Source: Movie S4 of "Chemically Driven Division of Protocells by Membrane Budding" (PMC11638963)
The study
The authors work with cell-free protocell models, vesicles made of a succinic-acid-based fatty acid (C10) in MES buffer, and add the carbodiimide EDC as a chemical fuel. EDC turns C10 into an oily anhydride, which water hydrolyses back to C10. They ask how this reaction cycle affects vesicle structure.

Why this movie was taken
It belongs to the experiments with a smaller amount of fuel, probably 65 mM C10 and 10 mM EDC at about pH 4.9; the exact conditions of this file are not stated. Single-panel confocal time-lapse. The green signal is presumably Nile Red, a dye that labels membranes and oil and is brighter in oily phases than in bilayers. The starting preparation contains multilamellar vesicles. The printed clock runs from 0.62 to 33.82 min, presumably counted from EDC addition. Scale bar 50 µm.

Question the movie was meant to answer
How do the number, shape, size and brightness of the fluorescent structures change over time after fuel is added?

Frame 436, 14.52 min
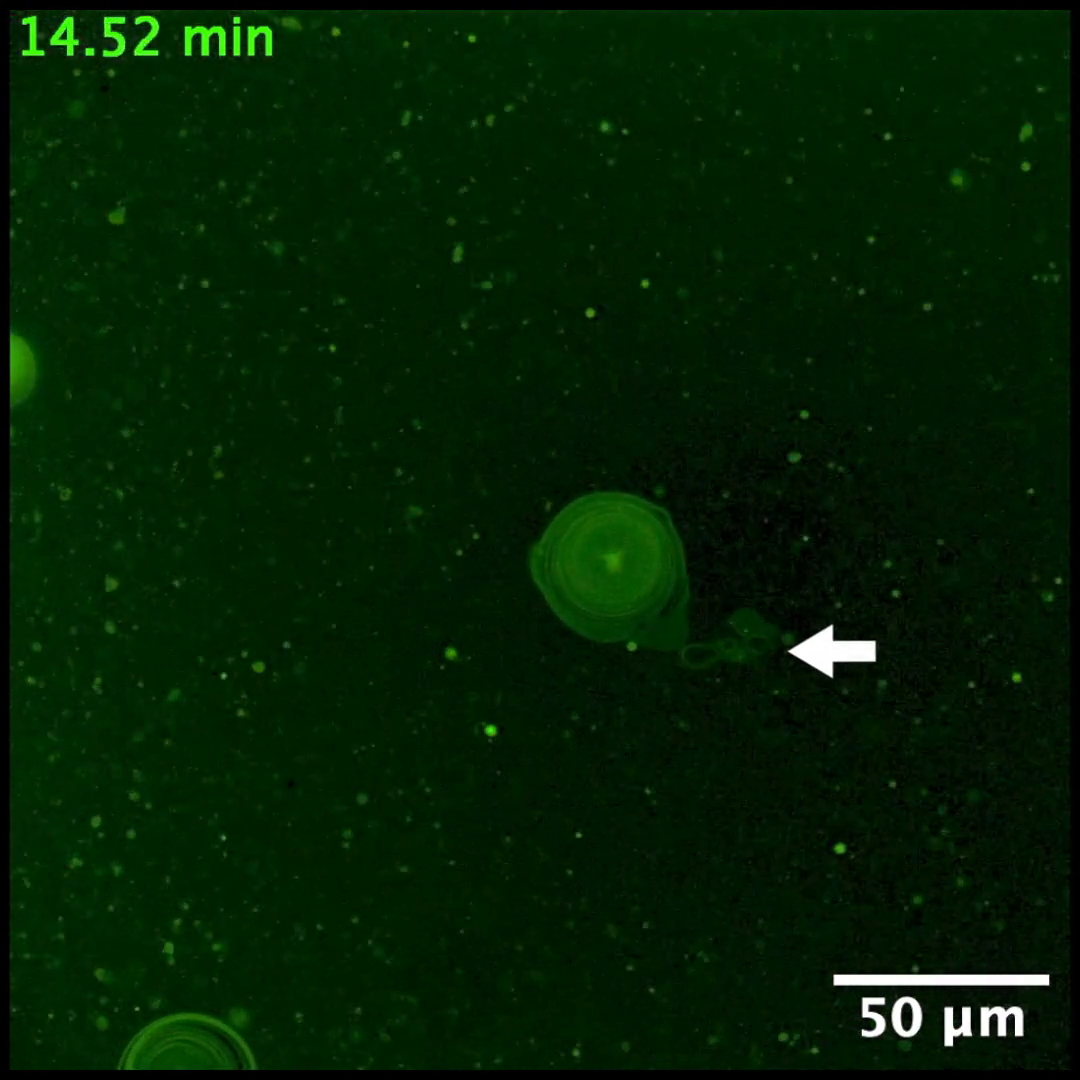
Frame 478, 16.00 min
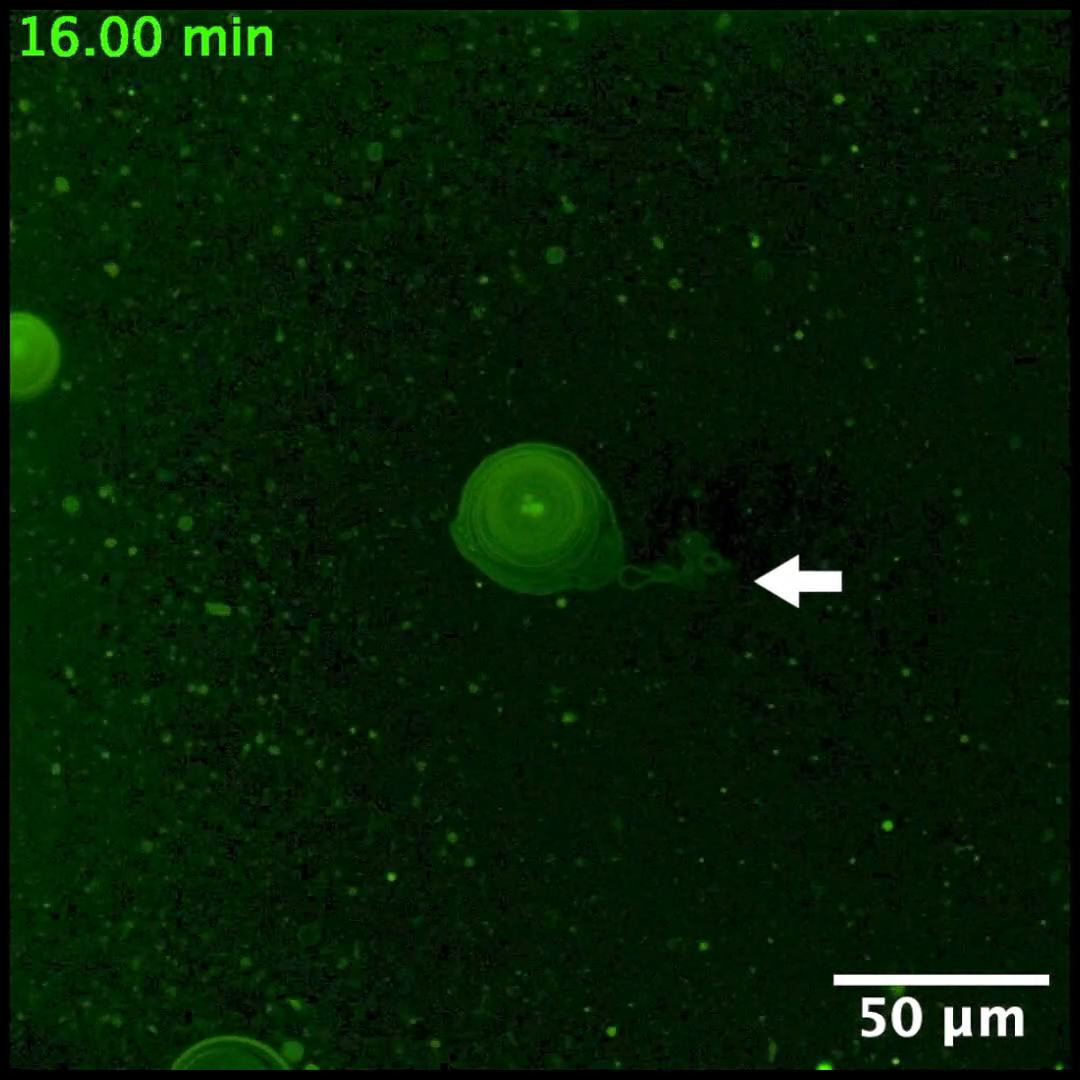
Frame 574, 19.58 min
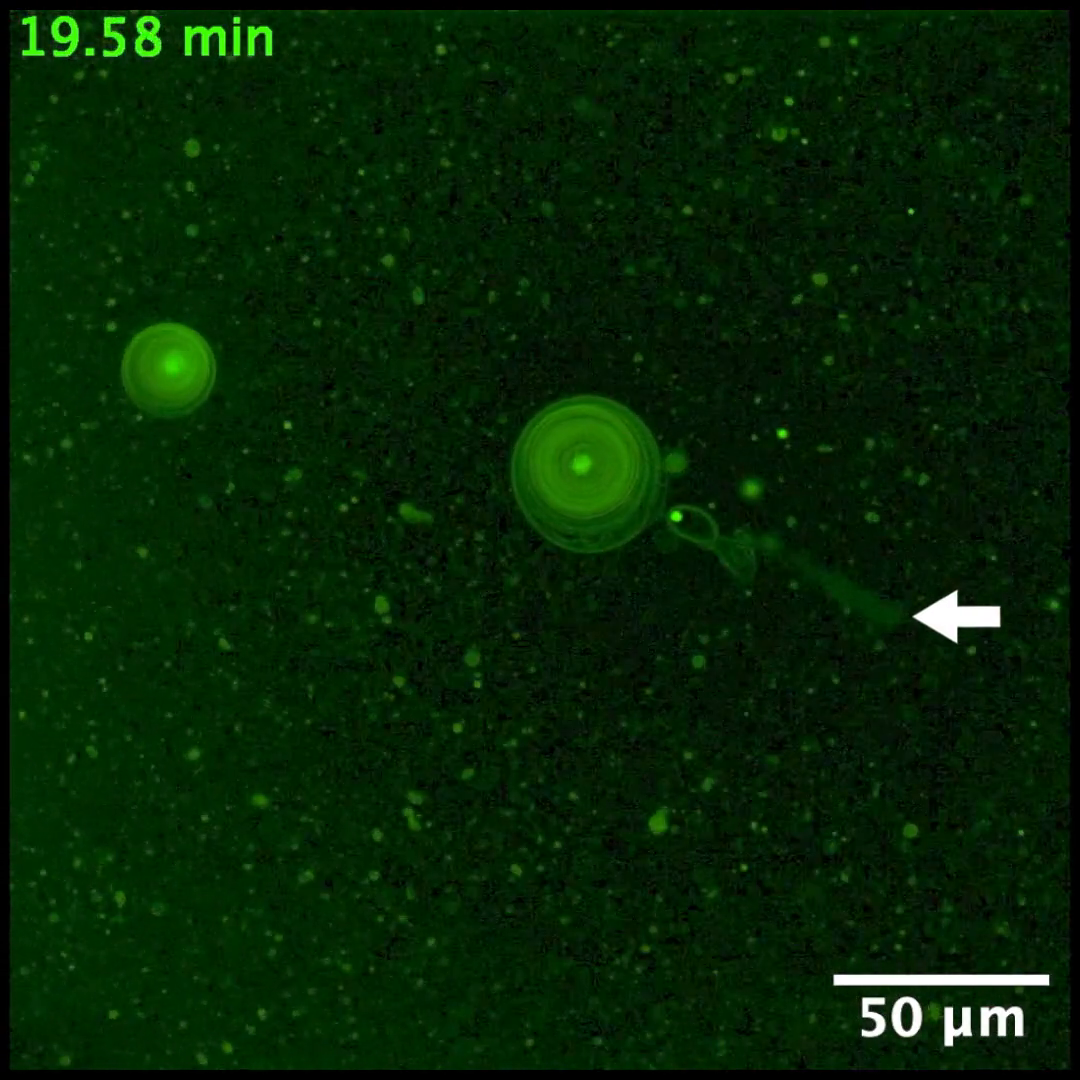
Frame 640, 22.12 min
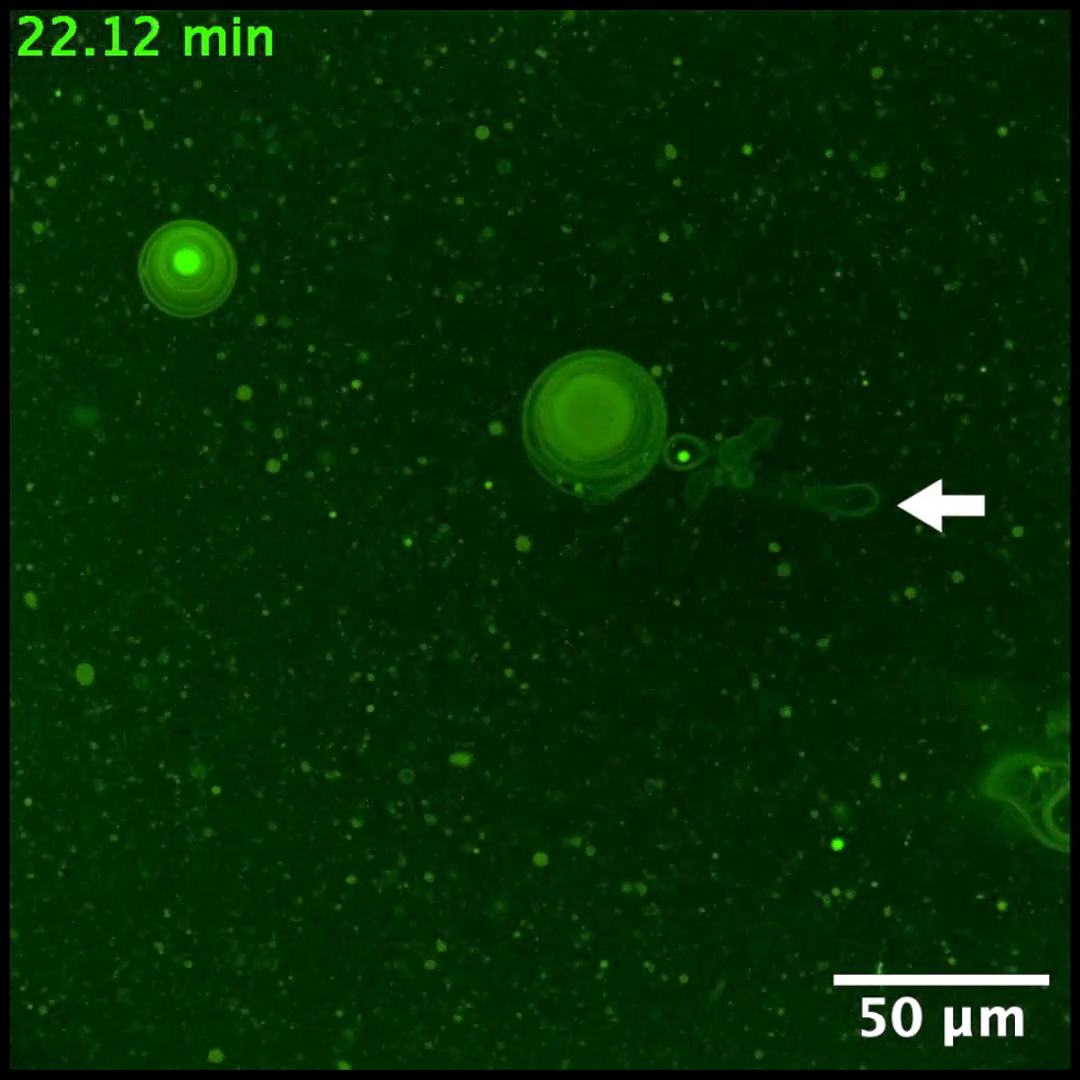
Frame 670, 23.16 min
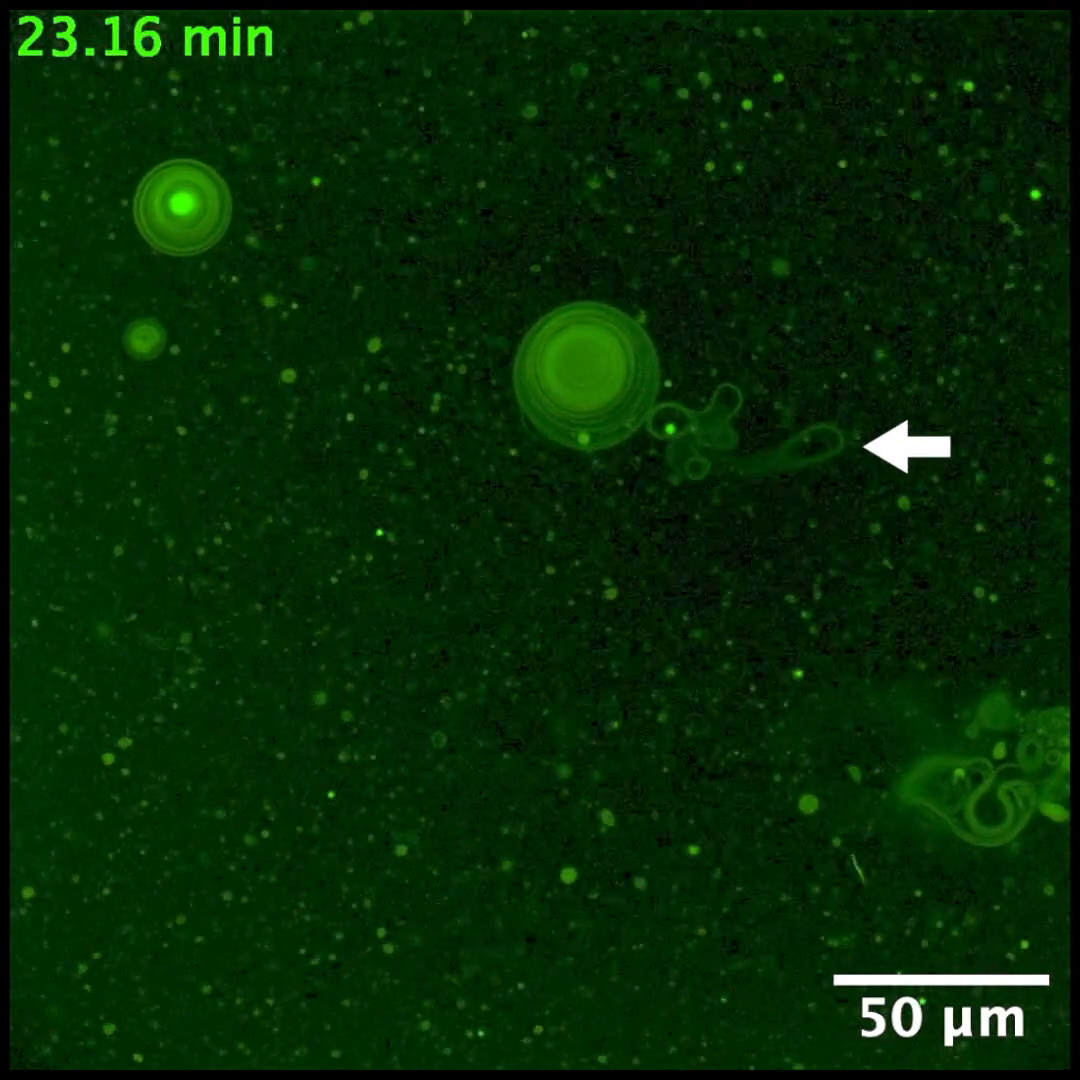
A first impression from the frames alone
Outer lamellae peel into loops and a long hollow tube while the inner rings stay round. Seen: the round vesicle (11.96 min) becomes a teardrop with loops (13.88-16.00 min), then carries a tail about 60 µm long ending in a hollow tube (17.6-18.6 min). The inner rings remain circular, and a smaller multilamellar vesicle stays round throughout. Known: excess area at low volume favours tubes and buds. Inference: late C10 return from anhydride may add area to the accessible outermost bilayers. The delay of over ten minutes, after most oil-like bodies have gone, would fit hydrolysis and not oil loading. Flow, adhesion of a drifting cluster or rotation into the section also contribute or compete.

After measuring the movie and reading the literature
Outer vesicle layers loosen and trail a tube
In one onion-like fatty-acid vesicle given chemical fuel, the loose outer membranes form a teardrop with a hollow tail around a rounder core, but the paper already presents this elongated daughter vesicle, and the tail comes into view too abruptly and evenly for its first sight to be its birth.

The decisive tests are missing: no matched unfuelled time-lapse, no z-stack, and no proof that the tail is continuous with the outer lamellae. The two tests I could run weaken the story. Tail appearance speaks against growth in the plane, and inner and outer roundness overlap.

The vesicle is an onion of fatty-acid bilayers. Fuel turns part of the C10 into oily anhydride, which water returns to C10. The first reader proposed that this late return enlarges the outermost bilayers, which peel into loops and a tube while inner rings stay round.

Seen, in one of two vesicles that could be followed: the outline, nearly circular at frames 293-393 (sd/r about 0.01), becomes irregular at 411-561 (0.03-0.06). The core edge keeps an axis ratio of 1.02-1.05 to frame 547, though its own sd/r (0.02-0.06) overlaps the outer values and it is less round later (1.08-1.11 at 585-623). The second vesicle stays round. At frame 521 a hollow 36 µm tube ends a tail reaching 59 µm from the body.

The timing is misleading. Outer layers are loose at 1.56 min and a ring comes into focus at about 7 min. The outline was also irregular at frames 99-165. Measured against control directions, the outer 18 µm of tail is absent up to frame 489 and present along its length by 493-497, about 0.3 min later. The likeliest reading is a tail made earlier that tilted into a single-plane recording.

Other movies: loops, buds or tubes appear in three of three other low-fuel movies, by about 4 min in S3 and S5. S6 shows a loose one-sided outer layer around a round core. None shows the same teardrop, and S5's interior reorganises, against undisturbed inner layers.

The paper already owns the main point. The SI names Movie S4 for the elongated daughter, the text gives the excess-amphiphile mechanism, and Scheme 1 draws a one-sided bulge on a layered vesicle. At 10 mM EDC most anhydride has gone by 11 min. That allows hydrolysis as the source, but layers already loose near peak anhydride show that some slack may precede it.

My reading: hydrolysis-derived membrane is the likeliest main source (55%, inferred), with focus and rotation setting when the tail is seen (85%). A docked cluster, preparation slack and oil loading remain open. Nothing wider than this one vesicle is claimed. What is left is mainly a caution: first visibility is not formation.

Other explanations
1. Focus and rotation only, tail formed earlier. For: tail appears along its length at once, haze then sharp loops, later re-blurring, loose layers from 1.56 min. Against: several minutes of clearly altered outline after frames 293-393. 85% for the timing; 20% as the whole story with no fuel effect.
2. A separate membrane cluster or daughter that docked. For: ring comes into focus near the body at about 7 min; gap between body and tail at 535-623. Against: loops sit at the teardrop apex at 411-509 and move with the body. 25% for part of the tail.
3. Slack from preparation or osmosis, unrelated to fuel. For: eccentric outer layers at 1.56 min; no matched control. Against: round unfuelled vesicles in one still. 25%.
4. Oil loading and not hydrolysis. For: loose layers at 1.56 min and loops at about 4 min overlap high anhydride. Against: the teardrop persists after most anhydride has gone. 20%.
5. Flow or drift drawing out the slack. For: the vesicle drifts tens of µm. Tail direction against flow was not tested. 30% as a contributor.
Percentages are not exclusive, since timing, membrane source and shape can have different causes.

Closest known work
PMC11638963 (opened, the source): nearest known paper. Same vesicle, same elongated daughter, same hydrolysis-to-excess-amphiphile explanation, and a one-sided bulge in Scheme 1. Left as new: only the explicit contrast of outer and inner layers in one vesicle, weakly measured, and the warning that first visibility is not formation.
PMC9224789 (opened by keyword): review of giant-vesicle deformation; the one passage returned is general.
PMC8607435 (not opened, abstract): heat-driven membrane-to-oil transitions in primitive cells.
PMC9961397 (not opened, abstract): simulated tubulation and budding as membrane area grows.
From memory, Zhu and Szostak 2009 describe a thin tail growing from the outermost membrane of micelle-fed multilamellar fatty acid vesicles. PMC2669828, tried as its id, is not in the open collection, so this is an untested lead.

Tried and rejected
First sector profile for tail emergence was confounded by a background gradient; redone against eight control directions with the arrow masked. 'Distal end first' is kept only as a visual impression. The 62% intensity contour is a brightness contour, not a lamella (half-range 6-18% even when rings look round). The first tracker lost the vesicle after about frame 720. Outer-trace diameters of 37-39 µm at some frames from 497 to 561 suggest the trace catches the tail base, and thresholded outlines at 649-673 (35-37%) include touching loops; neither is read as vesicle shape. Tube width nearest the bright droplet is unreliable. The >10 min delay was rejected as evidence for hydrolysis. Six literature searches gave no closer openable paper than the source.

